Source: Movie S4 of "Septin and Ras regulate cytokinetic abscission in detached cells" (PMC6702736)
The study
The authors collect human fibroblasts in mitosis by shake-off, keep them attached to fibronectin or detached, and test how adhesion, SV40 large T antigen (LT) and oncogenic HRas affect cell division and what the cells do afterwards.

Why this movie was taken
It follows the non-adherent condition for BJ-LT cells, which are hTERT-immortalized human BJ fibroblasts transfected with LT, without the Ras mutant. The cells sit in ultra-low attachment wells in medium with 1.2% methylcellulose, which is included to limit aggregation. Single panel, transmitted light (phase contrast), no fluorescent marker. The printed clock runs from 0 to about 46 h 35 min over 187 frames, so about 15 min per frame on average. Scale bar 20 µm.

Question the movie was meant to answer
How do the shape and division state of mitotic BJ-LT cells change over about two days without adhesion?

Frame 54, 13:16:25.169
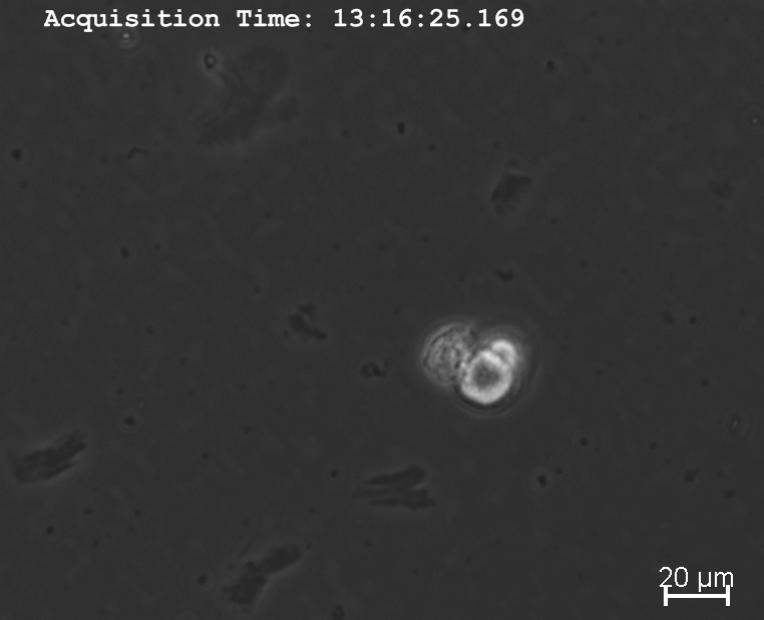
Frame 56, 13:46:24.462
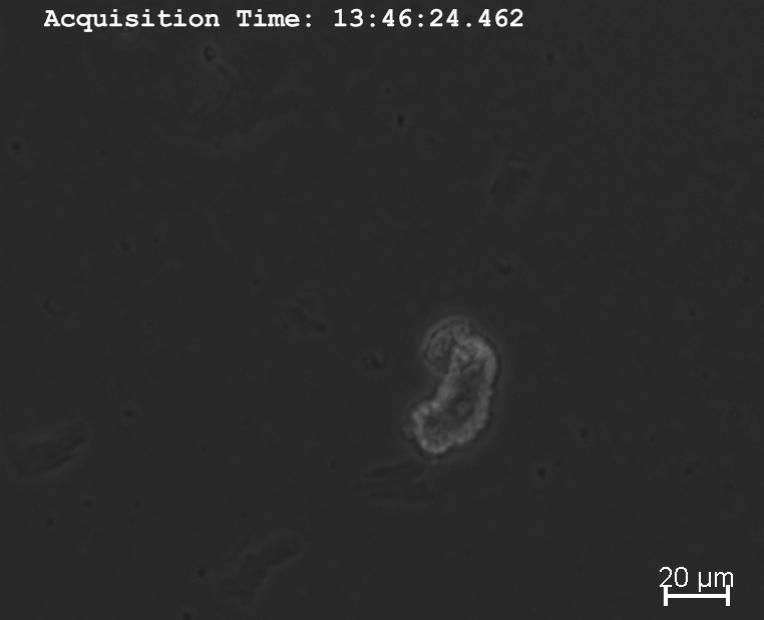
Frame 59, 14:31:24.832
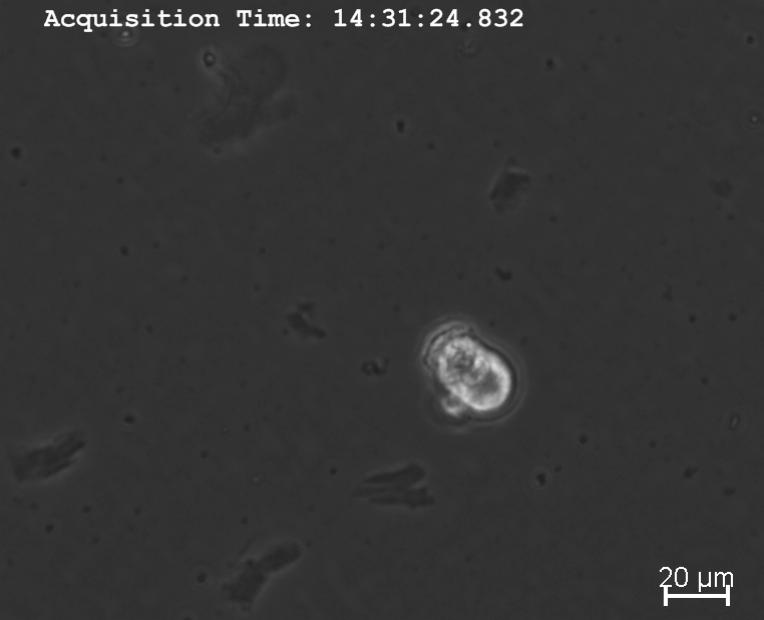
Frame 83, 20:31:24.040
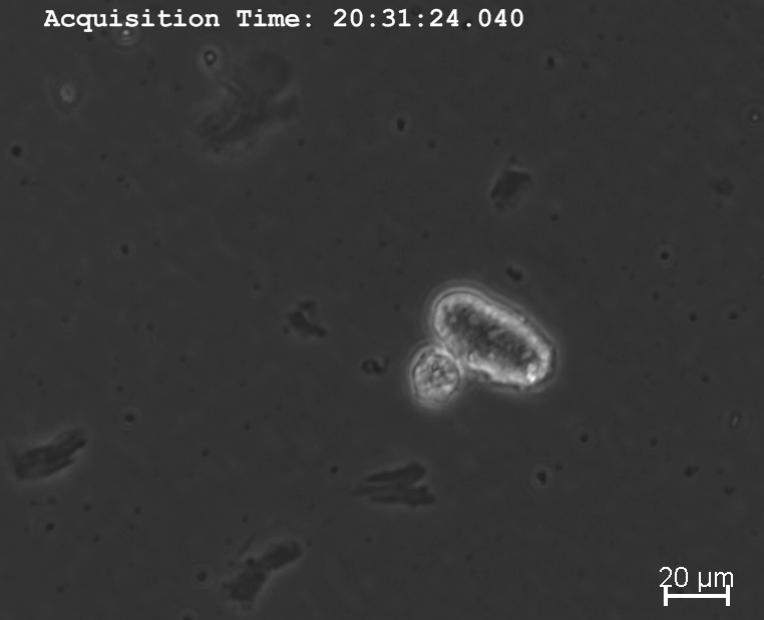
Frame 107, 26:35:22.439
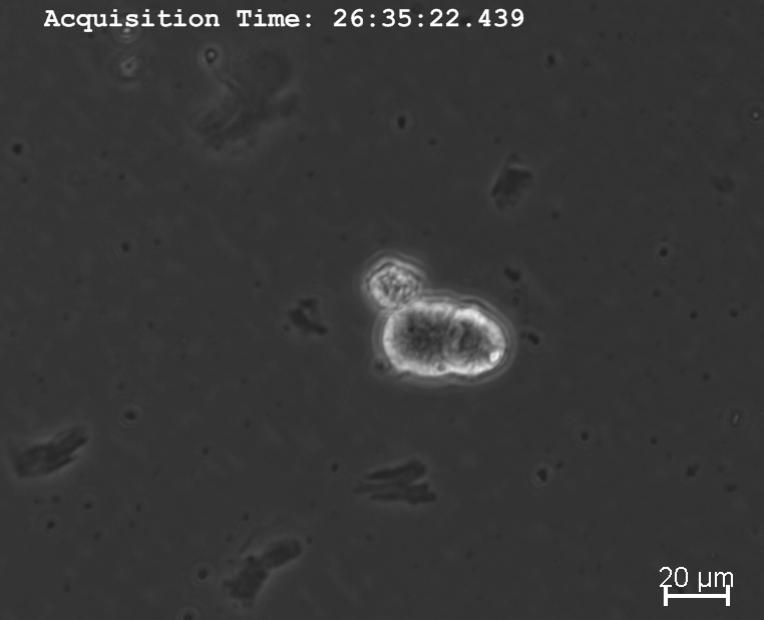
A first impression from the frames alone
The waist returns at a similar place for many hours, like a hinge that remembers an old cleavage plane. Seen: a transverse line or notches set off a distal lobe at 11:46, a dumbbell waist forms at 22:31, and an internal line with notches returns at 26:35 and 29:05. Smooth forms lie between (20:31, 25:35, 27:50). The distal lobe is the smaller part in these views, and bright granules at that end between 22:31 and 29:05 help show it is the same end. Established: cortical oscillations in suspended cells need not keep a fixed site, while a regressed furrow can leave septin, anillin or midbody remnants. Inference: a persistent cortical scar or incomplete septum may steer later contractions. The notes treat shifting cortical tension as a leading reading, but recurrence at one site is better explained by memory or by two joined compartments.

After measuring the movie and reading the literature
Recurring waist is real, one fixed site unproven
One floating fibroblast that had failed to divide formed a measurable waist in 15 of 36 elongated frames between about 21 and 30 hours, usually just past its middle, but a visible granule did not tie that waist to one spot, so the movie does not show memory of an old division site.

The tests that matter most came out against a remembered site, and the decisive one, imaging septin, myosin or membrane, cannot be run on this phase-contrast movie.

The movie follows one detached BJ-LT fibroblast body with a granular partner. The first reader saw a waist return at a similar place from 11:46 to 29:05 and suggested that an old cleavage plane acts as a hinge.

A waist does recur. In frames 85-120, two-sided notches were measured in 15 of 36 elongated frames, at 0.58 of body length on average, SD 0.067. Smooth shapes lie between them. Changing the segmentation moved the mean only between 0.53 and 0.61, but the spread between 0.04 and 0.12. The positions beat wide random placement, yet beat a simple mid-body preference in only two of five settings, and not in the main run (p=0.08).

The distal granule was then used as the landmark in 12 waisted frames. Its distance to the waist varied more than its distance to the plain midpoint (SD 15.5 versus 7.8 px). The granule may move, so this is evidence against a fixed site rather than disproof.

The longer claim fails. The 11:46 line lasts one frame, followed by hours of tumbling shapes. From about 16.5 to 19.5 h the neck lies near 0.4, and it is the proximal lobe that is pinched off. Later several waists appear together. The old plane is also uncertain: early frames show a sharp boundary between body and partner, although the authors' arrows mark lobes on the larger body. Rounded frames keep roughly similar estimated volume, with spread up to about 25%.

One BJ-LT cell in Movie S5 also gains and loses waists (62 of 97 elongated frames); site identity was testable in 0 of 2 other movies.

The paper's central claim is already memory-like: detached BJ-LT cells keep an unfinished bridge held by septin-7 after the midbody is gone. The nearest earlier work describes the same lobed state and warns that close contact hides the bridge. What is left as new is a description of one cell's waist coming, going and shifting.

By inference only, I put ordinary shape change with a mid-body bias at 0.6, a retained septin-held furrow at 0.3, and a scar steering new contractions at 0.06. Cause and mechanism are untested.

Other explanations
1. Unregressed furrow or bridge held by septin-7, two joined compartments (the authors' claim). About 0.3. For: septin at the bridge in most suspended BJ-LT cells at 24 h and after 3 h suspension plus 40 min re-plating. Fluid moving between compartments could shift a fixed ring's fractional position and its distance to a mobile granule, so tests (a)-(c) weaken but do not exclude it. Against: wide or absent neck in many frames; rounded forms without a large fall in volume.
2. Regressed furrow leaving a scar that steers later contraction (the reader's inference). About 0.06. For: recurrence after smooth frames. Against: landmark test, early site shift, failed mid-body null in most settings. Anillin and CEP55 are reported absent from the bridge in suspended BJ-LT cells.
3. The old plane is the junction of body and granular partner, sharp in frames 3-5 and 13-16. Undecided and compatible with the others; the authors' four red arrows at frame 166 all point at the larger body, which argues against it.
4. Rotation, overlap and bending. Likely for frame 48 and some one-sided notches (81-87); unlikely for 90-92, 113, 117. Remaining probability about 0.04 for it as the whole explanation.

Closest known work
Nearest: PMC6702736 (source, opened): same movie, persistent septin-held furrow. Left as new: only a descriptive measurement in one cell, that the visible waist comes and goes and changes position.
PMC3741384 (opened): cytokinesis-blocked detached cells stay multilobular through cell cycles; in many lines the two bodies press into an elongated structure where midbody retention cannot be judged. Same state, other cells, no waist tracking.
PMC5823655 (opened): septin-7 keeps the ingressed membrane after midbody loss in suspended BJ cells. No waist tracking.
PMC2705188 (opened): RhoA/myosin contraction furrows in non-adhering cells, mostly drug-induced; no fixed site in the passages read.
PMC12191188 (opened by keyword): no match to oscillation or regression terms.

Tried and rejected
Geodesic width profile: missed shallow notches visible in 107, 109, 113 and 116, so not used as a negative. Single notches: contaminated by the crevice beside the partner in 95-103, so only two-sided pairs were used. First sensitivity run returned no output; rerun smaller. Automatic granule picking jumped between spots; replaced by hand identification in 12 frames, which may still mix two granules late on. Frames 14-48 gave only three waists (0.46, 0.46, 0.49). S3 measurement unreliable. Some paper text and figures were opened before the final statistics. Not possible here: septin, anillin, myosin or membrane imaging, which the memory claim needs.

